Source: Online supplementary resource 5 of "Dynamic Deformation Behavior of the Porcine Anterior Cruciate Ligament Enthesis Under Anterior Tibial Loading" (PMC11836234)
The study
The authors mount knee joints from 6-month-old pigs in a 6-axis robotic system, cut a cross section through the attachment site (enthesis) of the anterior cruciate ligament (ACL) parallel to its fibers, and film it while the robot replays the motion recorded from the intact knee under load.

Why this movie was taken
It is one of eight movies of ACL entheses under 0 to 200 N of anterior tibial force (applied at 0.2 mm/s). From file order and magnification it is probably the enlarged view of the anteromedial bundle at the femoral attachment, at full extension; the caption does not say. It is a single-panel color digital microscope view of dissected, unstained tissue; colors are not markers. The ligament-bone boundary is in view; the reddish tissue at the bottom is presumably bone, with ligament above. Playback is about 5 times real speed. No clock, load readout or scale bar is printed.

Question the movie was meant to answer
How do the ligament fibers, near the bone and farther from it, behave as the load increases?

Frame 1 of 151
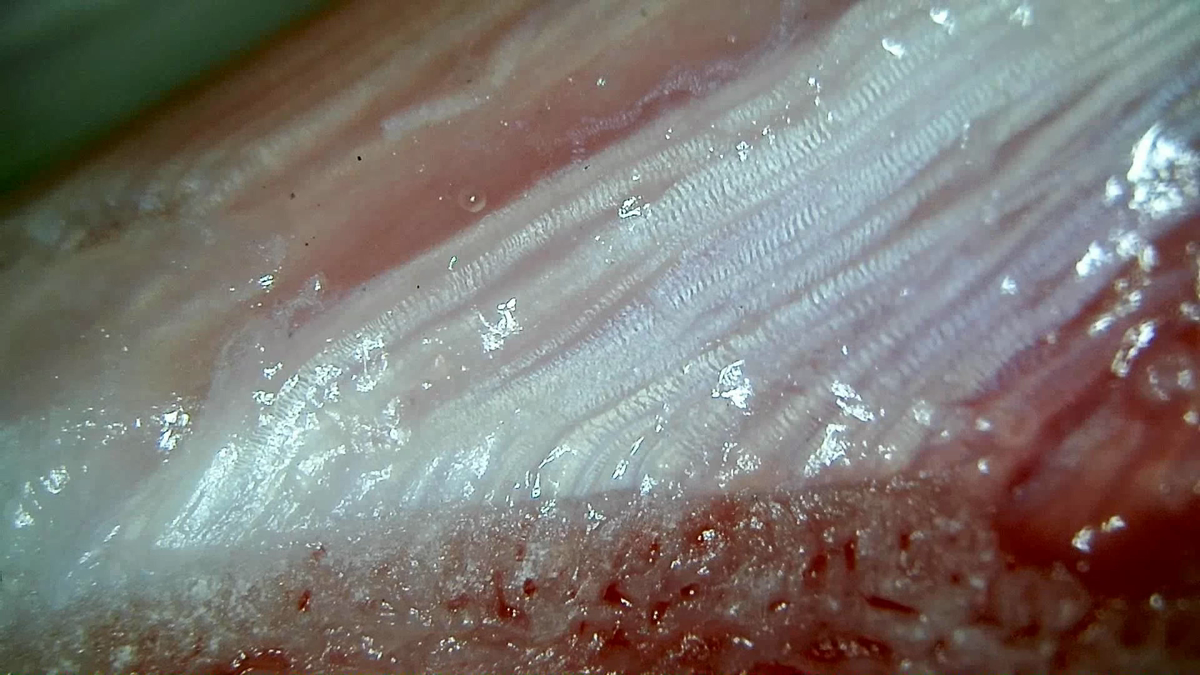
The ligament is at rest or nearly so: its collagen fascicles still carry crimp, the built-in waviness that lets a ligament lengthen easily before its fibers pull taut. In this unstained section, crimp shows as fine, regular cross-banding along most of the pale fascicles, because wavy collagen reflects light differently on each slope. The banding is clearest in the midsubstance away from the bone. Thin reddish seams, probably loose connective tissue, separate the fascicles and could let them slide past one another.

Near the attachment, the fascicles bend from their oblique course and meet the bone more steeply. The porous reddish tissue beneath is presumably trabecular bone with marrow spaces. In ACL entheses generally, uncalcified and then calcified fibrocartilage grade the stiffness between ligament and bone and keep fiber bending away from the hard edge; those layers cannot be told apart here, though a pale band lies along the junction. Crimp is harder to see in the brightest fibers at one end of the attachment, which may be straighter already, but surface glare leaves this open.

Anterior tibial loading will now test which fascicles lose crimp first, and whether fibers near the bone stretch, rotate or shear differently from those farther out. These are passive responses of the matrix, since no living cell reaction is expected on this timescale.

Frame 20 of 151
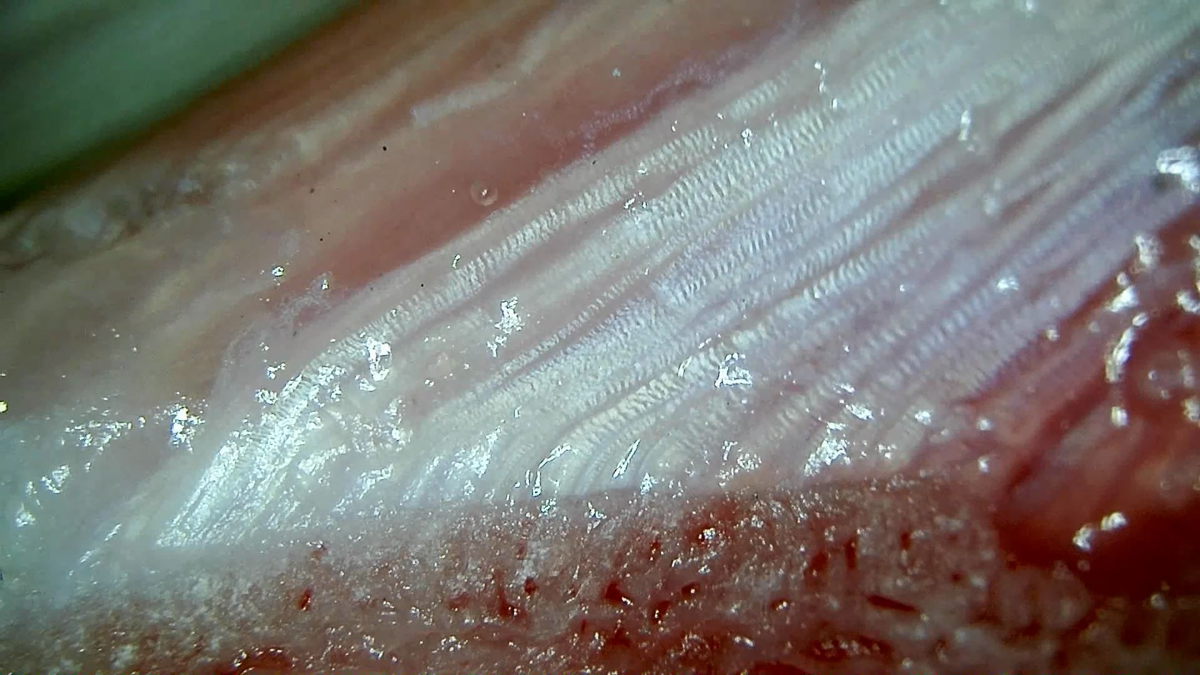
The soft tissue over the ligament is sliding along it, and the midsubstance fascicles are starting to swing away from a bone that stays almost still. The overlying tissue slides steadily through the whole interval, without a pause, and moves about five times as far as the midsubstance. The midsubstance moves mainly away from the junction rather than along its own fibers, so the outer and middle fascicles turn about 1° steeper to the bone. Fibers just above the bone hardly move, so displacement falls off steeply toward the attachment and the layers are shearing between tissue planes.

Crimp persists throughout, and its cross-banding grows clearer in the middle fascicles. That argues against appreciable straightening. Small fascicle rotation, slight relaxation that deepens the waves, or drifting surface fluid could each sharpen the bands. The joint is probably still taking up slack, in the low-stiffness "toe" region where wavy fibers straighten under little load in knee ligaments [PMC7761198]. Near the bone, the fibers keep nearly all of their bend.

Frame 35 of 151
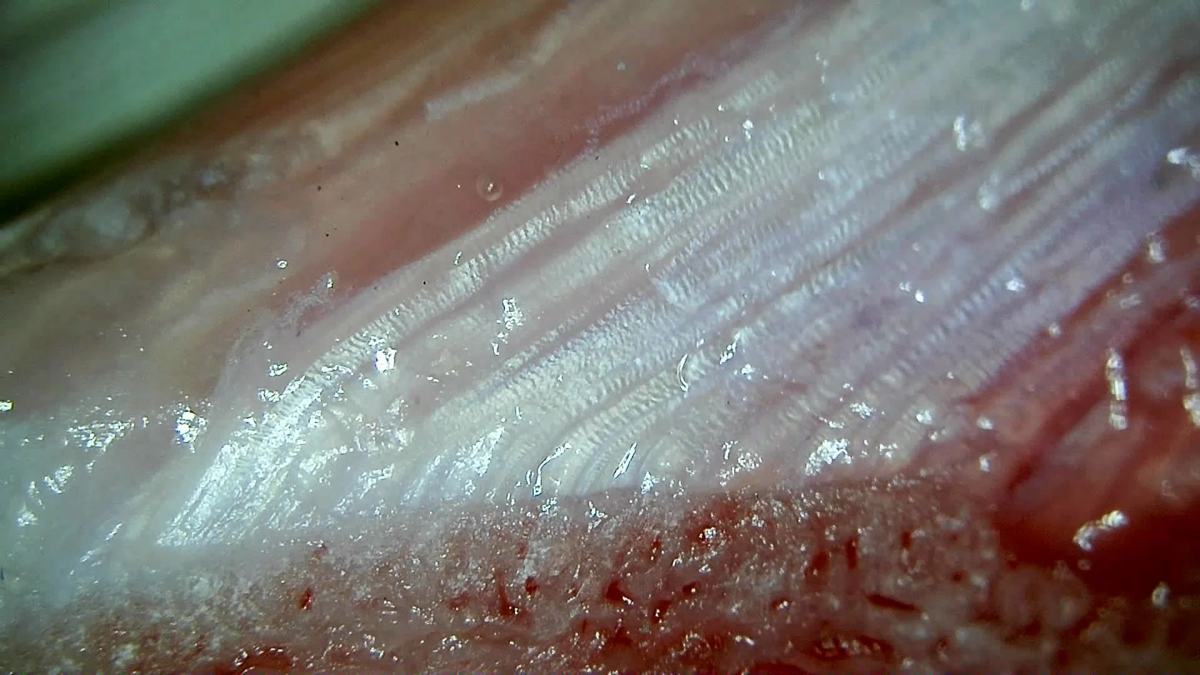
The outer and middle fascicles keep swinging away from the bone, and those farthest from it may be starting to uncrimp. Their motion is almost straight away from the junction, which turns them about another degree steeper, as if the slack curve of the ligament is being lifted toward a straighter path. The overlying soft tissue slides nearly as far again as before, while the bone and the fibers just above it barely move.

The cross-banding weakens in the outer midsubstance, mostly late in the interval (about frames 30 to 35). It persists in the middle fascicles nearer the attachment and in the curved fibers just above the bone, and even sharpens in one narrow deep fascicle. Fascicles with different slack lengths could be recruited at different times. However, the outer midsubstance is also drifting slightly out of focus as it moves, while the bone stays sharp, so early uncrimping there is only tentative.

Fibers at the bone lose less than a degree of their lean, so the enthesis has barely deformed. The ligament is probably still in its low-stiffness range.

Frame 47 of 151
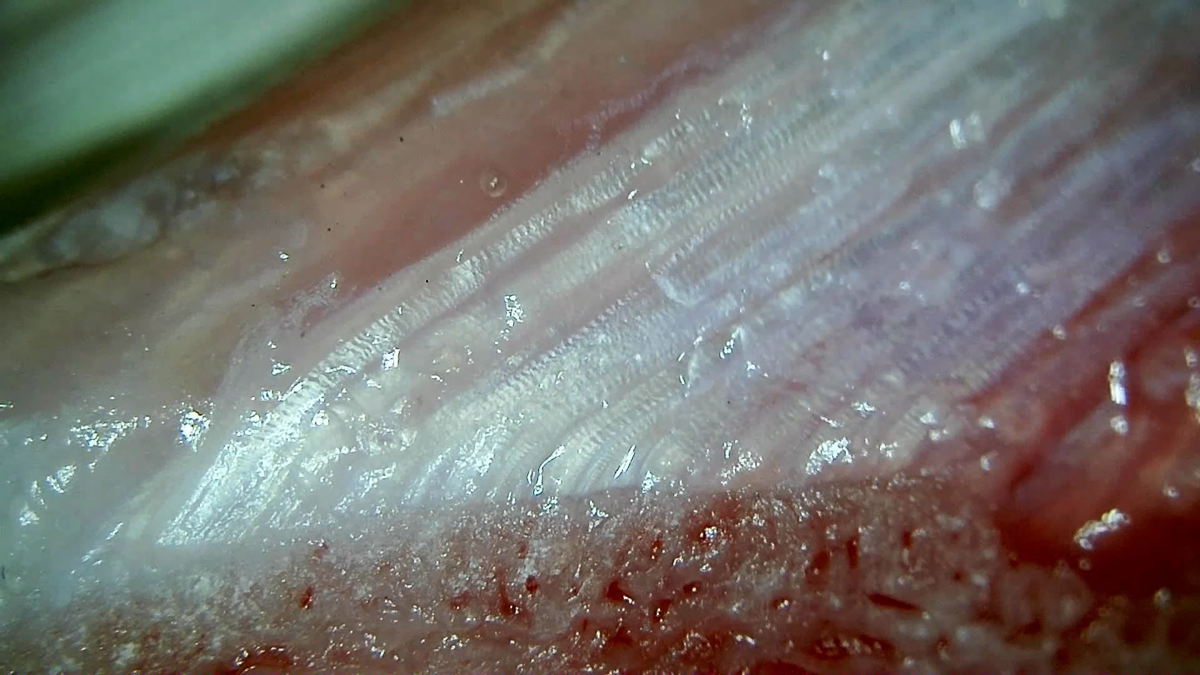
The ligament's outer and middle fascicles lift still farther from the bone and begin to separate from the deep ones, while crimp looks weaker only away from the attachment. The far fascicles turn about another degree steeper. The fibers at the bone lean over by about a degree, so the bend between them eases slightly: in the outer fascicle it has gone from about 26° at rest to about 20°. The deep fascicles no longer follow the middle ones outward, and the spacing between the two groups widens.

The banding weakens gradually in the far parts of the outer and middle fascicles. Nearer the attachment, the outermost fascicle, a middle fascicle and the curved fibers above the bone stay clearly banded. Part of this contrast could be real, if the bent, bone-anchored ends are still shielded from stretch. But the midsubstance loses focus while the bone and the near-bone fibers stay sharp, and the deep part darkens, so that surface is probably tilting or sinking. Fading there is weak evidence of uncrimping.

The overlying soft tissue slows to less than half its earlier pace, and the bone stays nearly fixed.

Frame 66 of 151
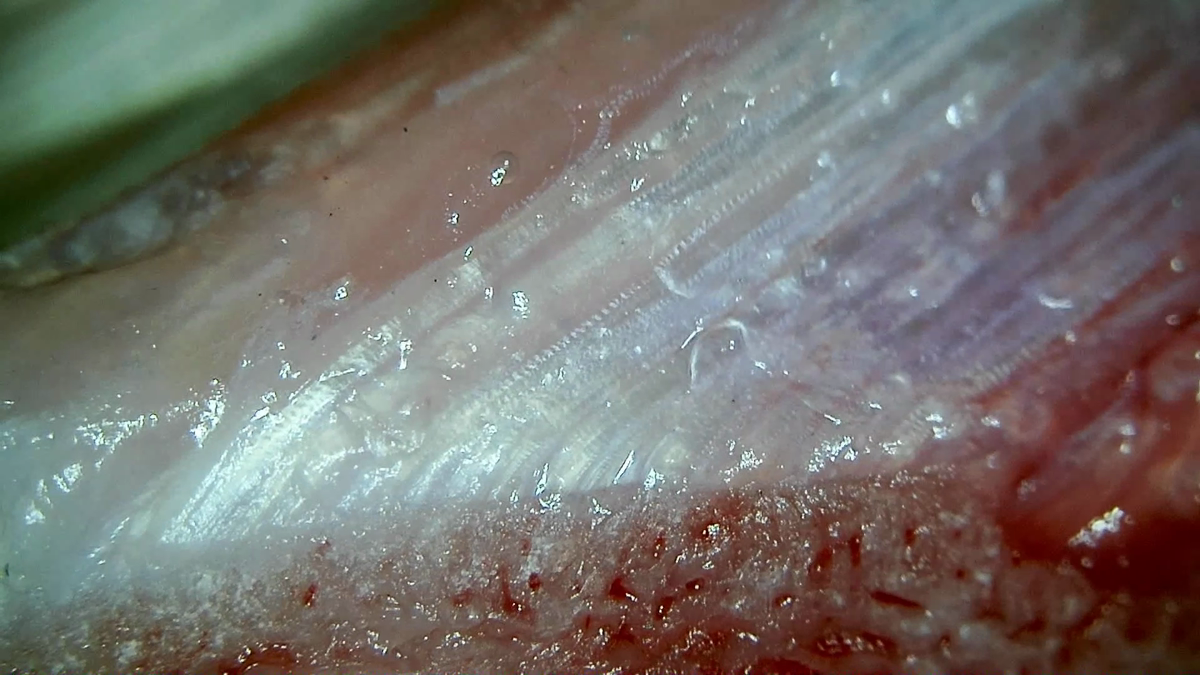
Fibers close to the bone are now losing their crimp, so tension has probably reached the attachment. The curved fibers just above the bone are sharply banded at frame 47 and keep only faint bands by frame 66, and the outermost fascicle turns smooth as it nears the bone. Their band contrast falls by nearly half while the bone texture and glints beside them stay sharp, so defocus cannot easily explain it. This is firmer evidence of uncrimping than the fading farther out, where the surface is less well focused. The deep midsubstance also loses its dotted banding by about frames 53 to 58, and straight streaks replace it. A beaded strip on a middle fascicle and a banded fascicle at the deep margin are probably slacker fibers not yet recruited.

The fibers also reorient. In the outer fascicle, the bone-anchored part leans about 2.5° more toward the pull while the far part turns about 2° steeper, which cuts its bend to about 16°. The middle and deep fascicles draw apart, and a dark seam opens between them. Tilt of the cut surface could add to that gap.

The bone begins to creep near the end of the interval. The ligament may be nearing the end of its toe region.

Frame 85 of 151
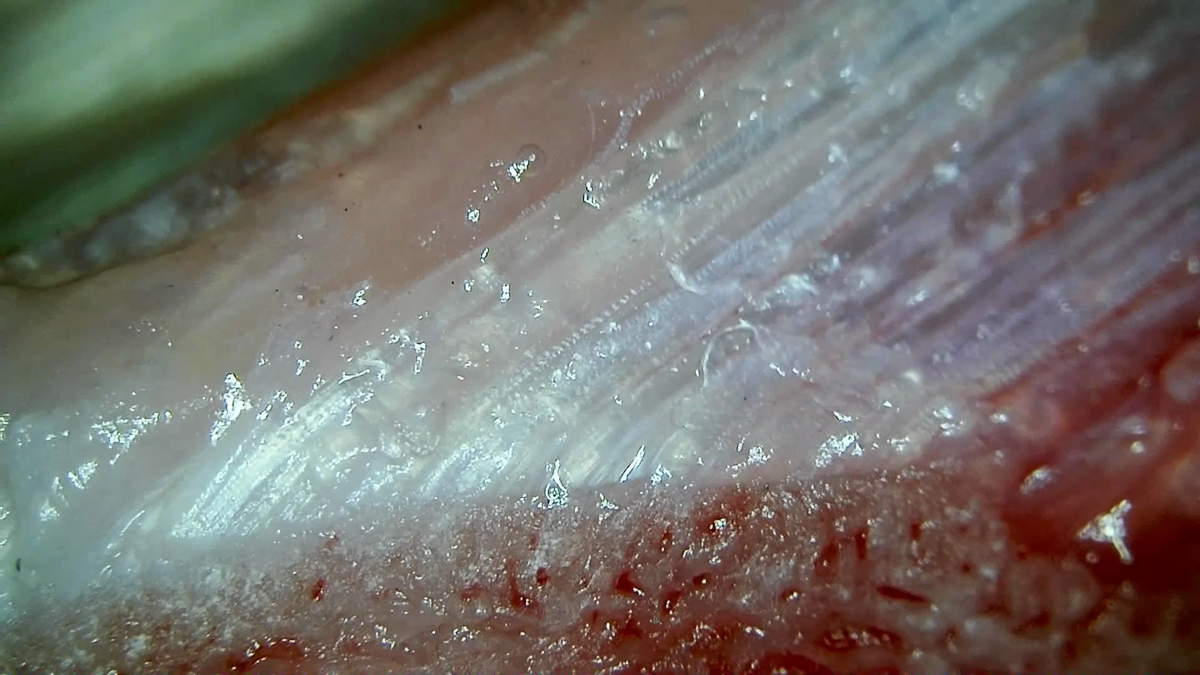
The attachment is now being carried along with the ligament, and the ligament shears over it. From about frames 60 to 70 the bone speeds up and then moves steadily, as a rigid body, along the junction and toward the ligament side. It covers about two-thirds of the distance of the overlying soft tissue. Rising tension may be deflecting the bone in its mount, or the replayed joint motion may simply move it; bone displacement alone cannot show load transfer.

At about frame 67 the midsubstance reverses. It had been swinging away from the bone, and it now slides along the junction and, apart from its far outer part, starts to settle back. The bone-anchored fibers of the outer fascicle lean a further 3.5° toward the pull, and those of a middle fascicle about 2°, while the far parts steepen by about 1°. The bend of the outer fascicle shrinks to about 11°. The fibers are thus pulling out of their initial curve into a straighter line through the insertion, with no separation from the bone.

Beading in the midsubstance is reduced to short strips and deep fascicles stand out as straight streaks, as expected of taut collagen. Near the bone, the residual bands change little. The deep marginal fascicle stays banded, so recruitment is still incomplete. A dark seam also appears between middle fascicles.

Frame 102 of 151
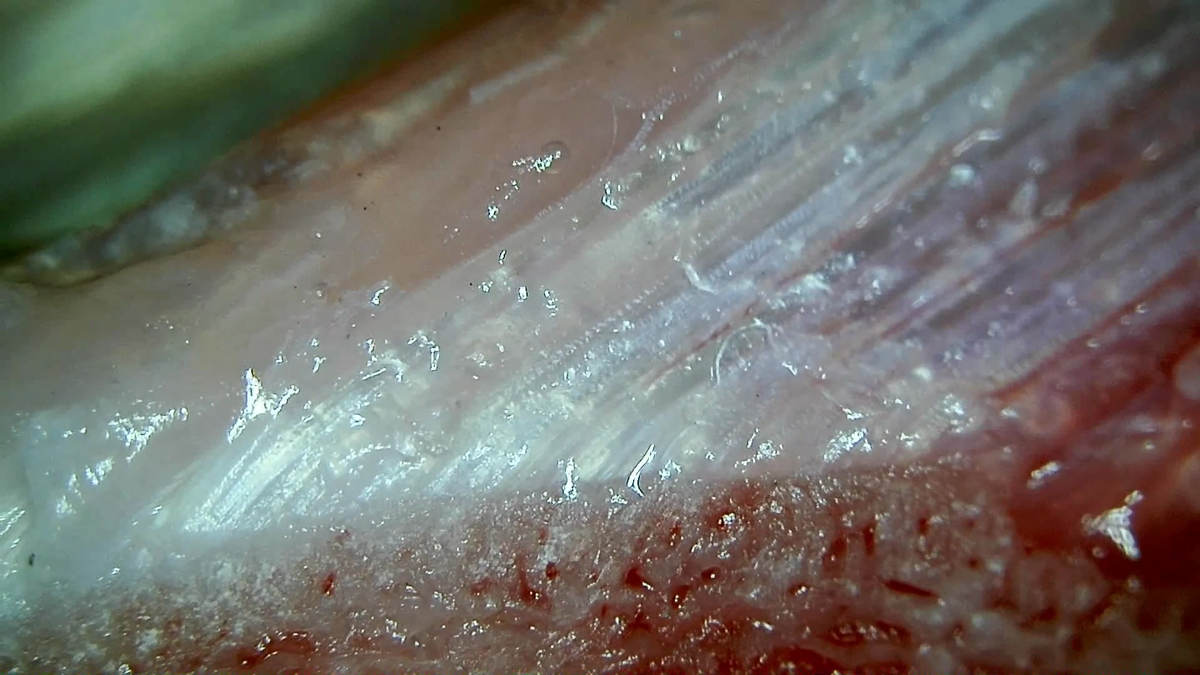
The ligament keeps sliding along its attachment and settling toward it, so the fibers at the bone lean farther. The midsubstance moves about 1.4 times and the overlying soft tissue about 1.7 times as far as the bone. Relative to bone, the midsubstance slides along the junction and comes closer to it in the same step. The bone-anchored fibers of the outer and middle fascicles lean by nearly another 2° toward the pull, continuing a rotation already under way, while the far parts hold their angle. The bend of the outer fascicle is now about 10°, against 26° at rest. The bone's own movement carries the whole specimen.

Crimp changes little. Fine bars remain visible in the middle fascicles at about the same contrast as at the start of the interval, so fascicle straightening has largely levelled off there. The deep marginal fascicle is banded until about frame 95 and then fades, which may be late recruitment of slack fibers or loss of focus.

A dark seam between middle fascicles lengthens by about frame 95. Fascicles may be sliding past one another there, or thinning surface fluid may expose loose tissue between them. The middle and deep groups as a whole come closer together, which argues against general drawing apart. No fiber tearing or detachment is visible.

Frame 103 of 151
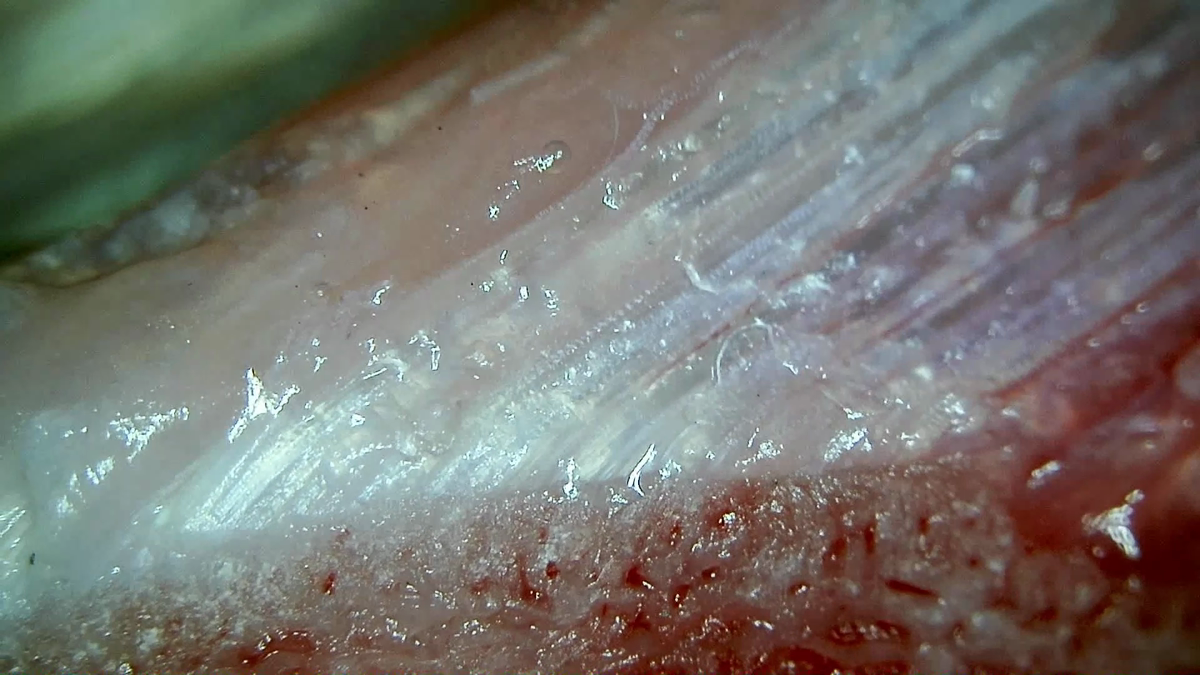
The ligament holds essentially the same loaded shape over this single frame step. The motion continues at its previous pace: bone and midsubstance advance by a barely visible amount and the overlying soft tissue slightly more. At this slow loading rate, that adds too little stretch to see. The insertion fibers keep their lean and residual bend, and no fascicle jumps, tears or detaches.

The whole view brightens at once by about 3%, bone and ligament alike, which is most likely a camera exposure step and not a tissue response. Fine detail does not become generally crisper with it. The residual beading in the middle fascicles stays as it was, so recruitment is probably still incomplete.

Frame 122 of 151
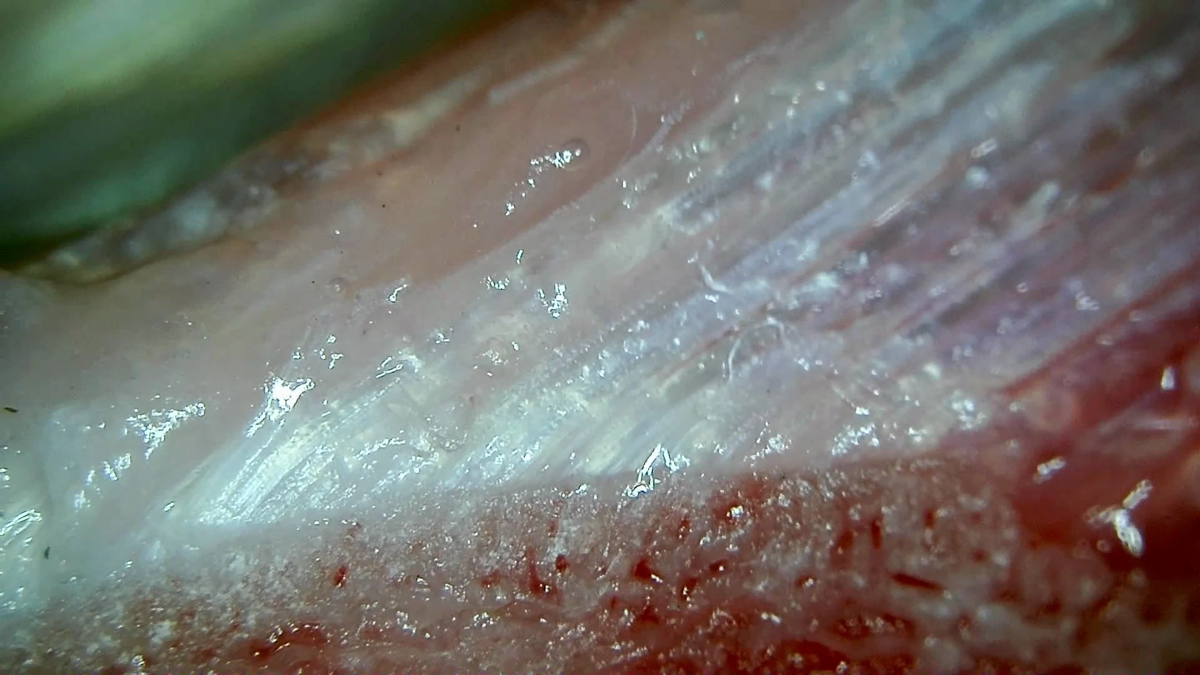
The ligament goes on sliding along the bone and settling toward it, and the fibers at the attachment lean a little farther. Relative to bone, the midsubstance moves along the junction and closer to it by about as much as in the preceding interval. The bone-anchored fibers lean by another 1 to 2°, while the far parts of the fascicles change by a degree or less. The fascicles therefore approach a straight line from the midsubstance into the insertion: the bend of the outer one is down to about 9°. The middle and deep fascicles also close up against each other, as expected if the ligament narrows while it is stretched, although tilt of the cut surface could mimic this.

The movement is gradual, with no sudden slip. Landmarks on the bone draw together by about 1%, so the specimen is probably tilting or receding slightly as it moves. Focus softens over bone and ligament alike and is poorest near frames 117 to 120. The fainter midsubstance beading and the loss of banding at the deep margin therefore say nothing about further recruitment. The insertion fibers stay anchored, and no tearing or detachment is visible.

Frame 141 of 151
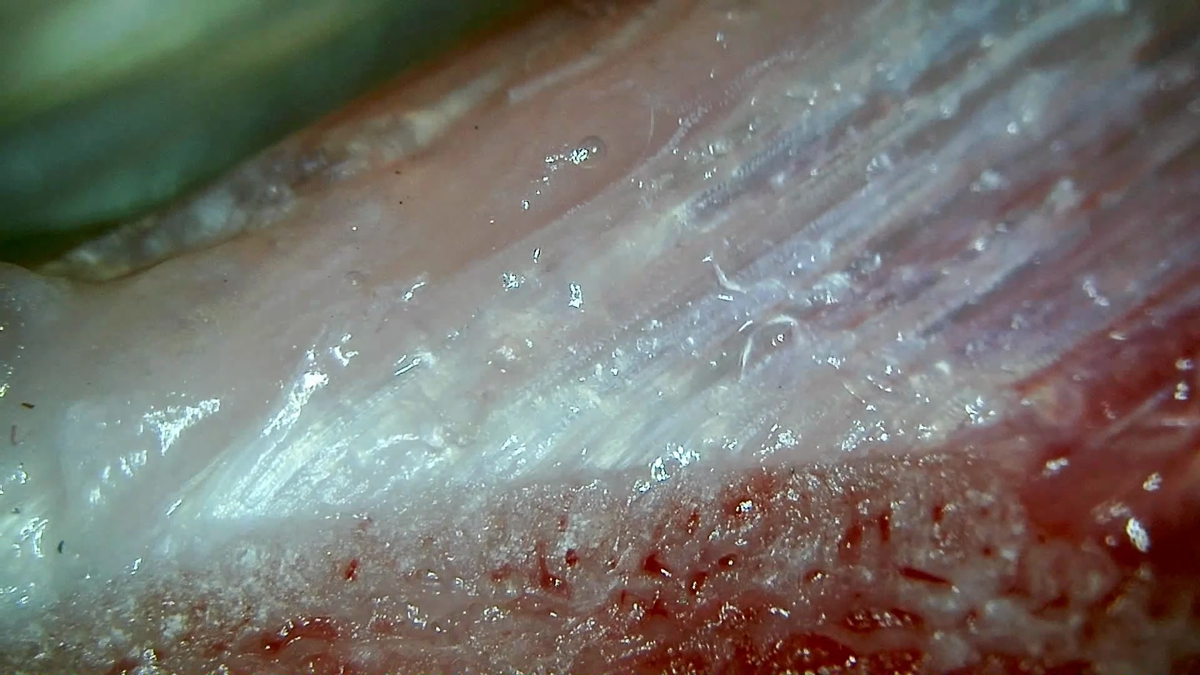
The ligament is still being drawn along its attachment at a steady pace, with its fibers now close to their final alignment. The overlying soft tissue moves about 1.7 times and the midsubstance about 1.3 times as far as the bone, and relative to bone the midsubstance continues to slide along the junction and settle slightly toward it. The bone-anchored fibers lean by only about another degree, and the far parts hold their angle. Fibers nearer the deep end of the attachment have kept most of their bend throughout.

Fine beading becomes visible again in the outer and middle midsubstance from about frame 129 onward. The bone texture and surface glints sharpen at the same time, after the soft focus around frame 120, and the tissue shows no recoil. The waves were therefore most likely present and merely blurred; there is no good sign that fascicles are slackening. Their presence does show that some surface fibers remain crimped late in the loading, perhaps because sectioning cut them short and they carry little tension.

The insertion fibers stay anchored, and no tearing or detachment is visible.

